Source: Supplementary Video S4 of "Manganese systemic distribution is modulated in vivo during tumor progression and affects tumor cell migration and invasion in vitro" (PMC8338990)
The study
The authors measure manganese in tumor-bearing mice, and test in culture how added manganese, and sulfated sugars such as heparin, bear on the migration of tumor cells.

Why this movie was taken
It is one of four time-lapse movies of scratch-wound assays, one per condition (control, manganese, heparin, manganese then heparin). Here Lewis lung carcinoma (LLC, mouse) cells were given 5 µM MnCl2 for 1 h, rinsed, scratched with a pipette tip, rinsed again and filmed in regular medium with unfractionated bovine heparin (0.1 ng/mL, a dose without anticoagulant activity). Single panel, grey transmitted-light images, no fluorescent marker. The methods give one image every 2 min for 24 h, but the file has 353 frames, so its exact time span and frame interval are unsure. No clock or scale bar is visible in the first and last frames. The condition comes from the supplementary caption and file order; no label in those frames confirms it.

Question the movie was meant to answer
How do cells at the wound edges move over time in this condition, singly or in groups, and how fast?

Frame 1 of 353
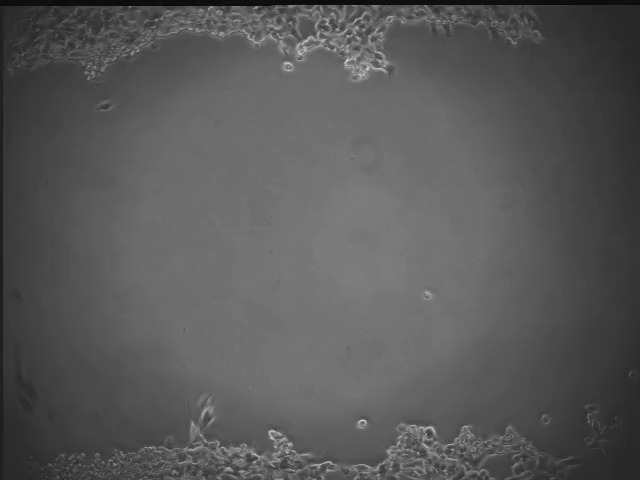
Two sheets of Lewis lung carcinoma cells face each other across a gap the pipette tip has just stripped bare. After such a wound, carcinoma cells gain free space on one side. Typically, Rac-driven actin assembly pushes lamellipodia into it, integrins grip the matrix on the dish, and myosin pulls the rear forward. Cell-cell junctions help decide whether neighbours advance as a sheet or break away singly. Division can also help fill the gap, so closure alone does not measure motility.

The experiment probes the grip and the guidance. Manganese is known to switch integrins to a high-affinity state and is a cofactor for Golgi glycosyltransferases, though after rinsing any lasting effect probably depends on metal taken up or on altered adhesions. Heparin can bind growth factors, matrix proteins and metal ions, so it could alter those responses.

The cells now appear to be at the starting state. Both margins are ragged, with lobes of crowded, bright, rounded cells that are probably loosely attached after scraping, and no broad lamellipodia are resolved. A few elongated cells project from the lower sheet, and scattered, mostly round cells sit alone in the gap, perhaps survivors or dislodged cells. One frame cannot show whether any are migrating.

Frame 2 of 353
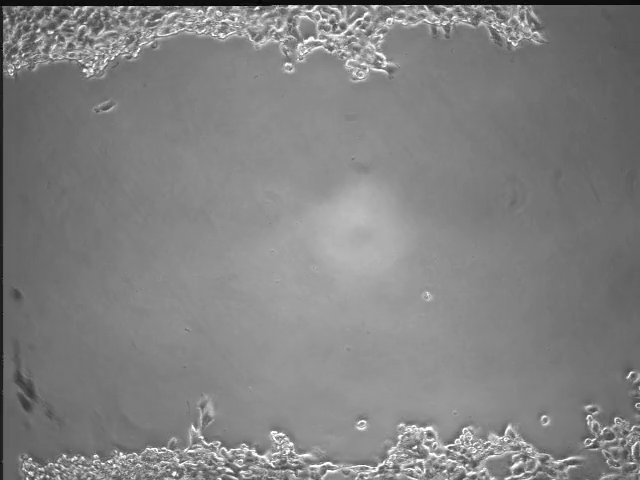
The carcinoma cells have not measurably advanced. Both margins keep the same lobes and notches, and the lone cells in the gap hold their places. Even illumination now reveals cells that were hidden before, so the apparent new cluster at the far end of the lower margin was already there and did not migrate in. This corrects the first note: at least one round cell there that seemed isolated lies beside a larger group.

Stillness fits the timescale. If the file spans about 24 h, one frame is only about 4 min, in which a crawling carcinoma cell would typically cover a few micrometres at most. Wounded cells also often need time to re-form adhesions and polarize. Behind the upper edge the cells remain packed in contact, so coordinated advance is possible, while the lower lobes are looser and might release single cells. Nothing yet shows an effect of manganese or heparin.

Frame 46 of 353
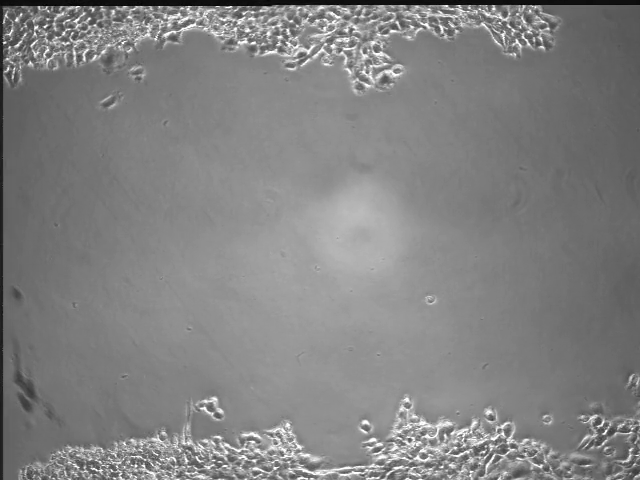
The carcinoma cells are moving from recovery into early, uneven migration. Behind the upper margin, the curled, bright rim resolves into distinct cells and the holes near the central lobe fill in, so cells are probably re-spreading and regripping the dish. That lobe gains about one cell length, while much of the edge advances less.

Cells move mostly as small, connected groups. A cell-tipped spike grows from a lower lobe, and loose cells gather beside the neighbouring notch. Exceptions appear at both edges: a small cell leaves the upper margin, and the lower sheet's elongated projection draws out into a thin strand with a compact cluster apparently separating from it. Release is therefore not limited to the looser lower lobes, as I suggested earlier.

Some edge cells extend flat protrusions, then round up, perhaps through failed adhesion or mitosis; no division is resolved. Isolated round cells barely shift, probably lacking traction. Without the control, none of this can be credited to manganese or heparin.

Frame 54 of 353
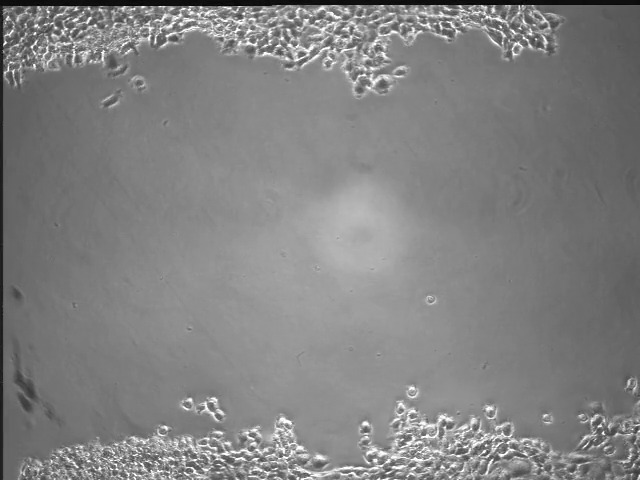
Single cells are now breaking from the lower sheet while the two margins barely advance. The thin strand is gone one frame after its last appearance, and a short, tapered cell remains beside the small cluster, then rounds up. It was therefore probably a stretched cell whose rear let go, rather than a projection shedding the cluster as I suggested. Such abrupt recoil fits tension, probably from myosin, overcoming rear adhesions, whereas protrusion is slower.

The lower spike lengthens until its tip cell leaves as a round body with clear space behind it, so contacts there have probably failed. Near the notch, cells instead line up in a short column, still touching.

At the upper margin, the small escaped cell moves about half a cell length farther out, becoming pointed and then round again, while another cell emerges behind it. Repeated rounding suggests cycles of weak adhesion, though mitotic rounding is possible; no division is resolved.

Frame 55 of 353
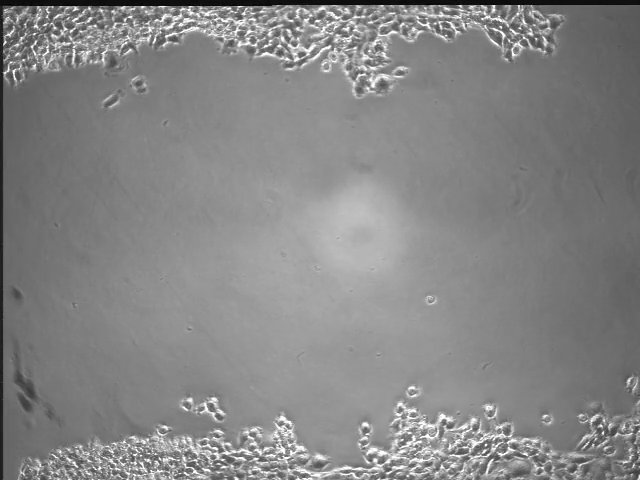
The carcinoma cells mainly change shape over this single interval, and neither margin measurably advances. The round cell that left the lower spike stays about where it was, so losing its neighbours has not yet given it directed movement. It probably still lacks a polarized front and firm grip. The short column by the notch also keeps its contacts, while the cell at its base looks rounder and brighter.

Beside the central upper lobe, two overlapping edge cells round up and move apart, so that two small, bright bodies now sit side by side. They look like daughters, but the inner one was already visible as a separate angular cell at the margin several frames earlier. It is therefore more likely a neighbour rounding and squeezing out of the crowded edge, with its grip on the dish reduced, than the product of a division.

Farther along that margin, the round escaped cell looks more two-lobed, which could reflect blebbing, an overlapping cell or division.

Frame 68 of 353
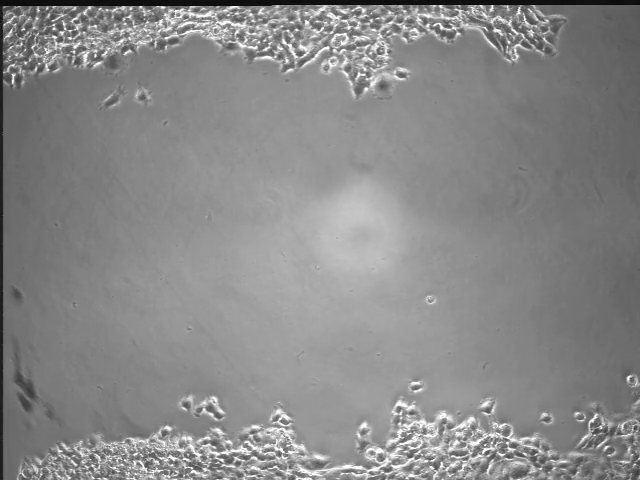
The carcinoma cells are regaining traction: several rounded edge cells flatten and polarize, although the sheets barely advance. The clearest case is the two-lobed escaped cell off the upper margin. It shifts about half a cell length into the gap, then spreads with pointed protrusions, while its elongated neighbour grows fine extensions but hardly travels. It remains one body, which weakens the division reading from the last note and favours blebbing or rounding before re-adhesion. The central upper lobe also sharpens to a flatter tip, and a broad cell beside it spreads a ruffled, fan-shaped edge, probably a lamellipodium pushed out by actin.

The cell released from the lower spike creeps slowly outward by less than its own length, then elongates roughly parallel to the margin, so it is gaining an axis but not one aimed across the wound. Another lower-edge cell pushes outward on a thin tail still joined to its neighbours.

By the notch, the column stays connected while its base cell rounds up, possibly for mitosis. The paired small cells by the upper lobe stay rounded and close together, more likely neighbours that rounded at the edge than daughters.

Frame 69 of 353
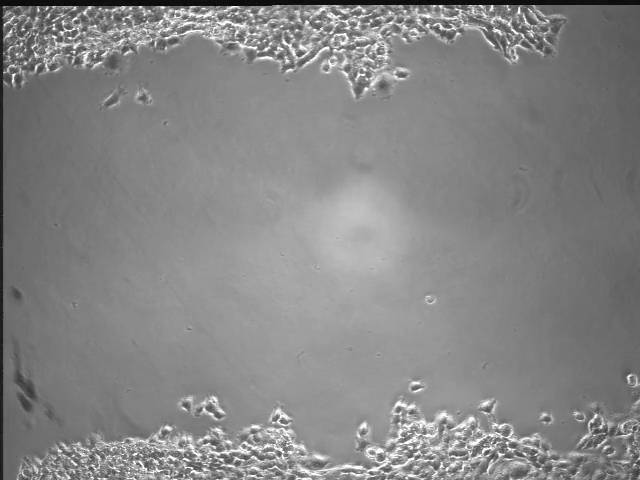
The carcinoma cells hold their ground over this single interval: neither margin measurably advances, and the small cluster off the lower sheet keeps its spacing and contacts. That fits slow crawling, in which adhesions turn over and protrusions are tested for many minutes before a cell body shifts noticeably.

The clearest change is in the cell released from the lower spike. Its rounded, elongated body becomes more angular, with a tapered corner, while its centre stays almost in place. It is probably spreading and testing a new protrusion, so the axis noted last time was not yet a settled direction of travel, though one frame cannot show that the new shape will last.

The two escaped cells off the upper margin stay spread and pointed, so their renewed grip persists at least briefly without producing travel. By the notch, the column remains connected and its rounded base cell shows no resolved division.

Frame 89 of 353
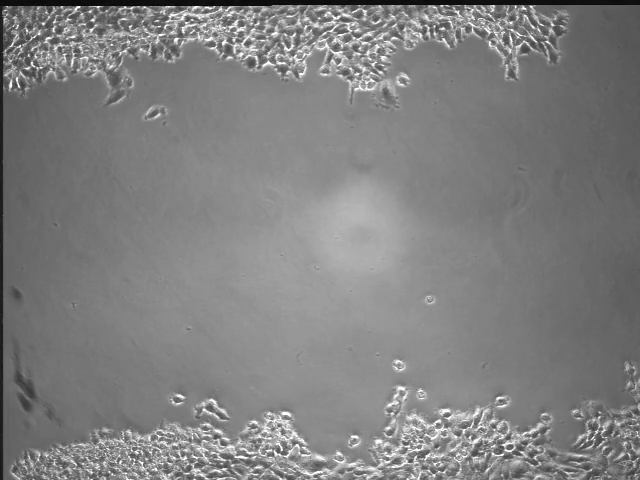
The carcinoma cells are turning protrusion into travel, mostly as single cells and short chains while the sheets gain little. The cell released from the lower spike moves obliquely outward by more than its own length, alternating between pointed and rounded shapes. It probably advances by repeated grip and release, and unlike before, it now has net movement across the wound. The lone round cell in mid-gap stays put, so this is not drift. Behind it, a second cell stretches from the spike, detaches and rounds up, while the remaining spike cells form a narrow, connected column. The lower-edge cell on a thin tail spreads sideways, then also rounds up.

Protrusions also fail: the notch column breaks up as its outer cell falls back toward the sheet and rounds. The sharpened tip of the central upper lobe withdraws and leaves a short thin strand. The strand then lengthens outward, beyond where the tip had been, so it is probably a live actin-driven protrusion rather than a passive retraction fibre.

Off the upper margin, one escaped cell moves on alone, but a flat cell extends from the sheet to meet its elongated neighbour, so separation can be reversed. Farther along, a lobe grows a finger about one cell long.

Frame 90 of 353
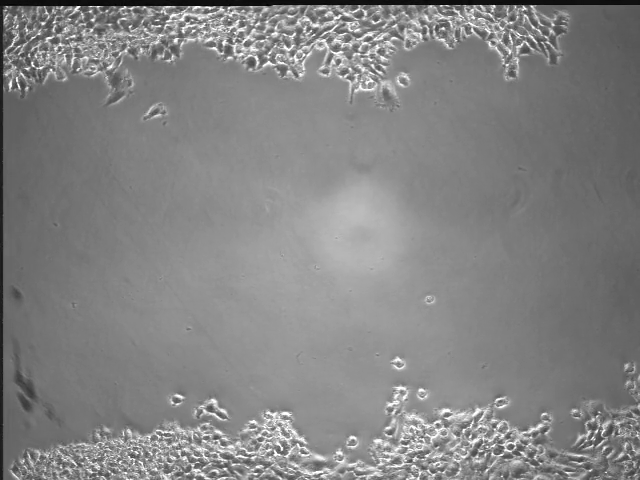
The cell that left the lower spike has begun to polarize again: its round body turns angular and puts out a short pointed protrusion roughly parallel to the margin, while its centre shifts outward by only a fraction of its length. This fits the grip-and-release cycle I proposed, with actin probably pushing out a new front, but that front is not aimed across the wound and may not last.

Its neighbours differ. The second detached cell stays round and nearly in place, probably still poorly gripped, while the spike's outermost cell broadens and becomes more angular without breaking the column's contacts.

Off the upper margin, the lone escaped cell draws into a more compact, tapered shape with little travel, and the flat cell still touches its elongated neighbour, so that reconnection holds for now. Neither sheet measurably advances, so cells are changing shape faster than they are covering ground.

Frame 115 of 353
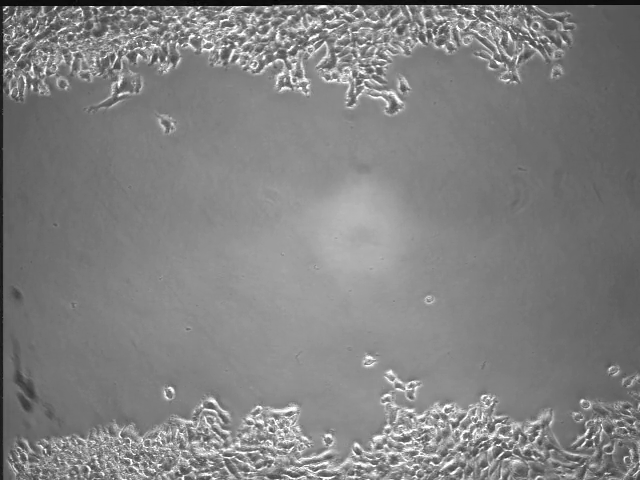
The carcinoma cells are now advancing more as connected groups, several loose cells are reincorporated, and one edge cell almost certainly divides. At the lower margin, the cell that had dropped its tail stays a smooth, bright ring, then lengthens and becomes two touching, smaller round bodies within about two frames. The pair soon flattens against the lobe. Its earlier rounding thus probably ended in mitosis, and division already adds cells at the edge.

Off the lower sheet, new cells bridge the gap to the small cluster, making it part of a lobe. The second cell released from the spike touches the column again as the column branches outward, so contacts can probably re-form once protrusions meet. The central upper lobe's thin strand fills with a broad cell body, as expected of a protrusion that a cell follows. Beside it, the flat edge cell compacts while staying linked to the lobe.

The lead cell from the lower spike travels about two cell widths, steadily but nearly parallel to the margin: its polarity persists without closing the wound. The lone upper escapee advances by less than its length, while the neighbour of the reconnected flat cell stretches a long process. The round mid-gap cell remains stationary.

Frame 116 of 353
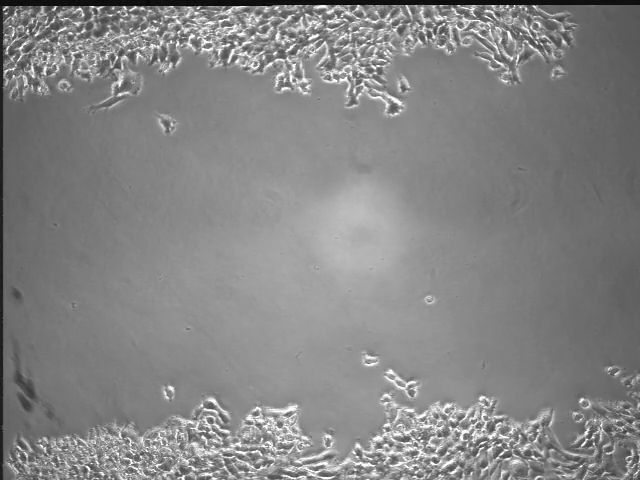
The carcinoma cells mostly change shape over this single interval, and neither sheet measurably advances. Several loose cells lose their rounded outline almost in place: the lead cell from the lower spike broadens and turns angular, a round cell beyond the far end of the lower margin flattens, and a detached cell off the upper margin changes from upright to flatter. They are probably re-spreading as actin pushes out new edges, though one frame cannot show whether any grip will hold.

The clearest rearrangement is in the branched column behind the lead cell. Its outer cells draw into a straighter, oblique chain, and their link to the basal cell thins or parts. The contacts I described as re-forming therefore look labile, perhaps as cells pull against one another, but a fine connection could be unresolved.

The central upper lobe's broad tip cell stays spread on its stalk, so that protrusion keeps its hold for now. No division is resolved.

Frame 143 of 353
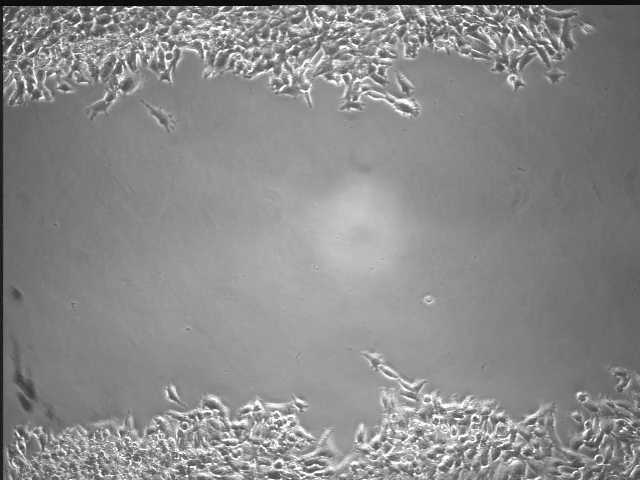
The carcinoma cells are rebuilding contacts and grip more than they are closing the wound. The lead cell from the lower spike stops travelling and, almost in place, extends a pointed process outward while its rear joins the chain behind it. The chain's base then meets the sheet beside its original stalk, as cells there extend too. The parting I noted last time was thus temporary, and the former single leader now heads a multicellular strand. Whether true junctions hold it or the cells merely touch cannot be seen.

Another loose lower cell stretches a tail back to its lobe. Off the upper margin, the lone escapee quickly grows a long process toward the sheet, then thickens into a spindle without advancing, probably because opposing adhesions balance. Beside the central lobe, a rounded cell re-spreads as a spindle without resolved division, while the lobe's tip cell shifts about one cell width, mostly along the margin. Upper edge cells flatten and gain only modestly.

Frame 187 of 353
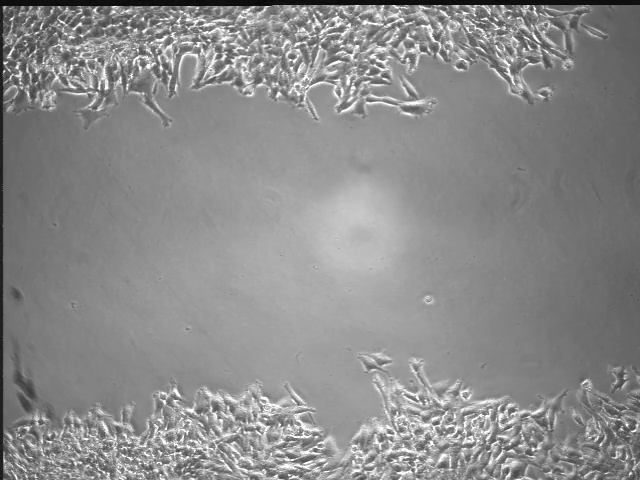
The carcinoma cells are again pulling loose members back into contact, so the margins become fuller while the wound stays wide open. Off the upper margin, the lone escapee's long process reaches the sheet early, and its body then draws back toward the flat edge cell before stretching outward again. The balance of adhesions I proposed was therefore brief: the sheet-side grip probably won, and myosin shortened the cell toward it.

The lower lead cell leaves its chain early together with the cell just behind it, while the cells nearer the base collapse into the sheet. The two stay in contact, come to lie side by side and barely travel, so a detached pair, like a detached single cell, makes no directed run. Later a column regrows almost to them and a new finger rises alongside, showing that these strands repeatedly break and rebuild.

Elsewhere the loose lower cell is absorbed into its lobe, the lower edge gains roughly a cell length in places, and an upper finger extends to meet a detached cell. The central lobe's tip cell still lengthens mostly along the margin. Near the notch, a round cell late on gives way to two smaller bodies, a possible division.

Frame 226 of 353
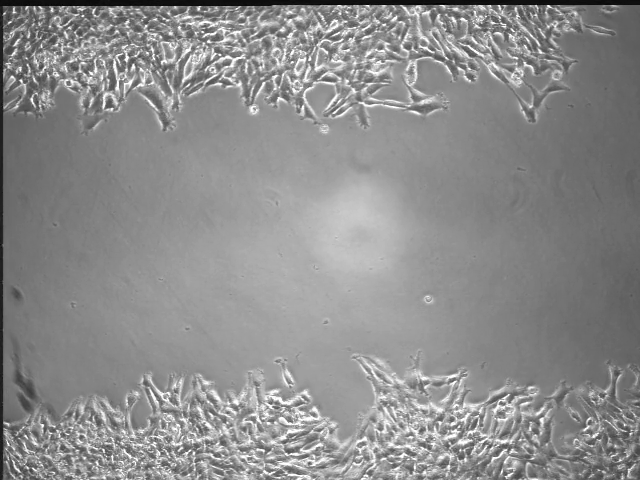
The carcinoma cells are consolidating their outposts: pioneers hold their places while the sheet catches up. Off the upper margin, the spindle's tip hardly moves while the flat cell draws out along it and neighbours converge behind, closing the pocket at their base. The tip probably serves as an anchor that following cells pull toward. The central lobe's tip cell fans out, shifts a little farther along the margin and gains a second link to the sheet.

At the lower edge, the lead pair is reached by the regrowing column, whose head then lengthens. The finger beside it spreads sideways into a bridge. Other lower cells extend forward by up to about a cell length, and one near the notch seems to pull free. Beside the notch, a smooth round cell becomes two equal, touching bodies within about three frames, a likely division just behind the edge.

Retraction continues too. An upper finger lengthens slowly, then late in the interval collapses, leaving a small, round, granular body where its tip had been. Several other bright, round cells appear at that edge; there mitosis, weak adhesion or early death could explain them, and no split is resolved.

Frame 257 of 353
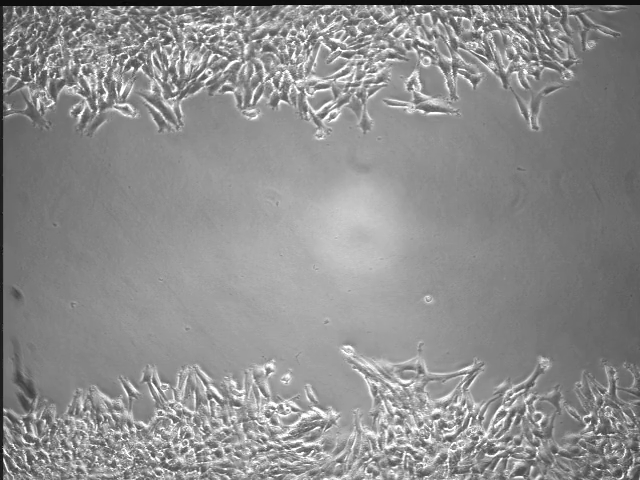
The carcinoma cells keep exchanging members between single and group states, and the wound stays open. The cell that pulled free near the lower notch quickly recoils into its leading end, as if its front adhesions held while the rear let go. It then creeps sideways, rounds up and joins the neighbouring finger as its new tip. A second cell detaches behind it and stays single, mostly rounded, so escape here is frequent but often reversed by contact.

Along the lower edge, cells joined to the sheet extend a new finger by about a cell length, and the bridge beside the long-lived column tightens into a taut-looking strand, probably under myosin tension. The column's head rounds up only late in the interval.

At the upper margin, the stretched cell linking the central tip cell to the lobe lets go early and snaps back within about a frame into a compact body beside the tip cell, where it re-elongates. So fast a recoil suggests the link was under tension, and it explains the second body there without a division. The nearby collapsed finger regrows to touch its granular body, and another round edge cell flattens, making early death less likely for the latter. The spindle's tip advances only slightly.

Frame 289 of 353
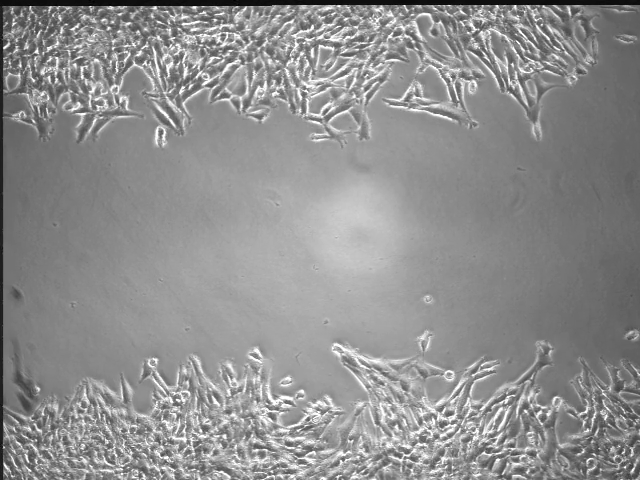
The carcinoma cells keep making bridges that pull apart, so single cells are released while the wound stays wide open. At the upper margin, an edge cell rounds, then stretches across a notch to the neighbouring lobe. Soon afterwards it loses its original lobe and becomes a bright body at the neighbour's outer side, ending elongated beyond its tip. Rear release under myosin tension is likely, but mitosis could also explain the rounding; no division is resolved.

The lower taut bridge also fails abruptly, its spanning cell becoming a ball at the shortened end within one frame. So fast a recoil supports tension overcoming adhesion. The ball then stays a smooth ring to the end of the interval, so it may also be entering mitosis, when cells are known to dismantle their focal adhesions [PMC9106588]. Later, the bridge's outward process fills with a cell body, still tethered by a thin tail. Elsewhere, a lower finger's tip cell detaches, rounds, then moves back beside the finger.

Grip is rebuilt too. The granular upper body draws out into a spindle, so early death now looks unlikely, while the finger cell touching it sends out branched protrusions. The central tip cell regains a sheet contact, while the spindle tip and the lower column's head advance by less than a cell length.

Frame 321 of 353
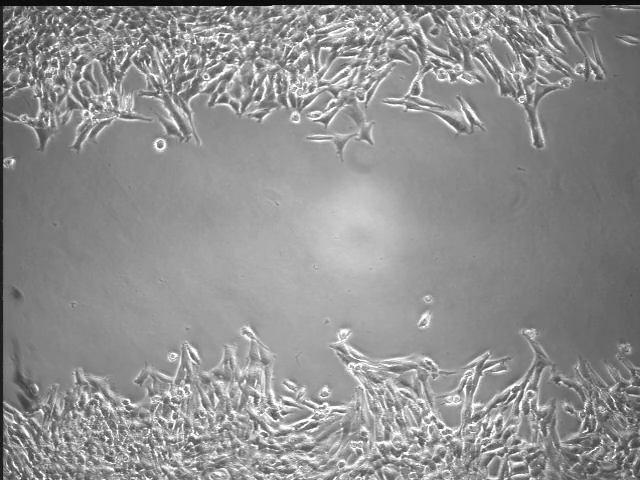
The carcinoma cells are dividing at the wound edge as well as migrating. The round cell at the end of the failed lower bridge quickly becomes two equal, touching bodies, which later flatten beside the lobe. Its rounding was therefore probably mitotic, and the adhesion loss that accompanies mitotic entry [PMC9106588] may have helped loosen the bridge. Later, a rounded cell in the neighbouring recess also becomes a pair, and a ring-shaped cell inside the long-lived column gives way to two small bodies. Some gap filling thus reflects proliferation rather than motility.

The tethered cell breaks its tail early, then alternates between round and elongated while creeping outward about one cell length, stopping near the stationary mid-gap cell. Connected cells also advance: a lower finger gains roughly a cell length and the long-lived column's head shifts obliquely outward.

At the upper margin, one link beside the central lobe gives way, leaving elongated cells on the remaining strand. The elongated escapee creeps outward by more than a rounded-cell width, then late in the interval rounds up and recoils partway back, from weaker outer grip or mitosis. The wound remains wide open.

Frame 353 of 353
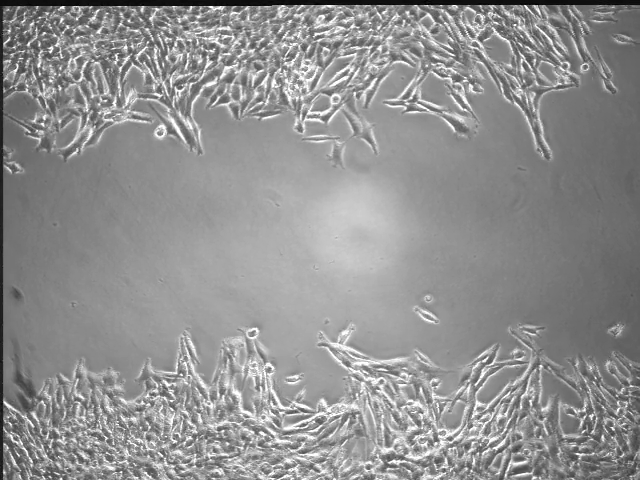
The carcinoma cells end the recording still extending in linked fingers and shedding single cells, with the wound open to a little over half its starting width. On the lower edge, one finger's tip cell sends a pointed process outward, then quickly rounds up and stays round, from lost grip or mitosis. Beside it, a neighbouring finger advances a broad, flat front, so the group gains ground even as its leader stalls. The long-lived column's tip forks as the small cell on its head stretches outward, while the head of another large finger flattens into elongated cells lying mostly along the margin. At the far end, a cell clears the sheet, while a loose notch cell rejoins it. The cell near mid-gap rounds, then stretches obliquely with little travel.

The recess pair spreads into the sheet, consistent with daughters. The upper escapee stays a smooth ring for about twenty frames, then abruptly becomes two-lobed and blebs before settling against its lobe. This could be a division with overlapping daughters, but two separate cells are never resolved. Another upper finger gains about half a cell length.

Overall, advance is mostly collective, with frequent, often reversible single-cell release. Speed needs a scale and timing; any manganese or heparin effect needs the other movies.

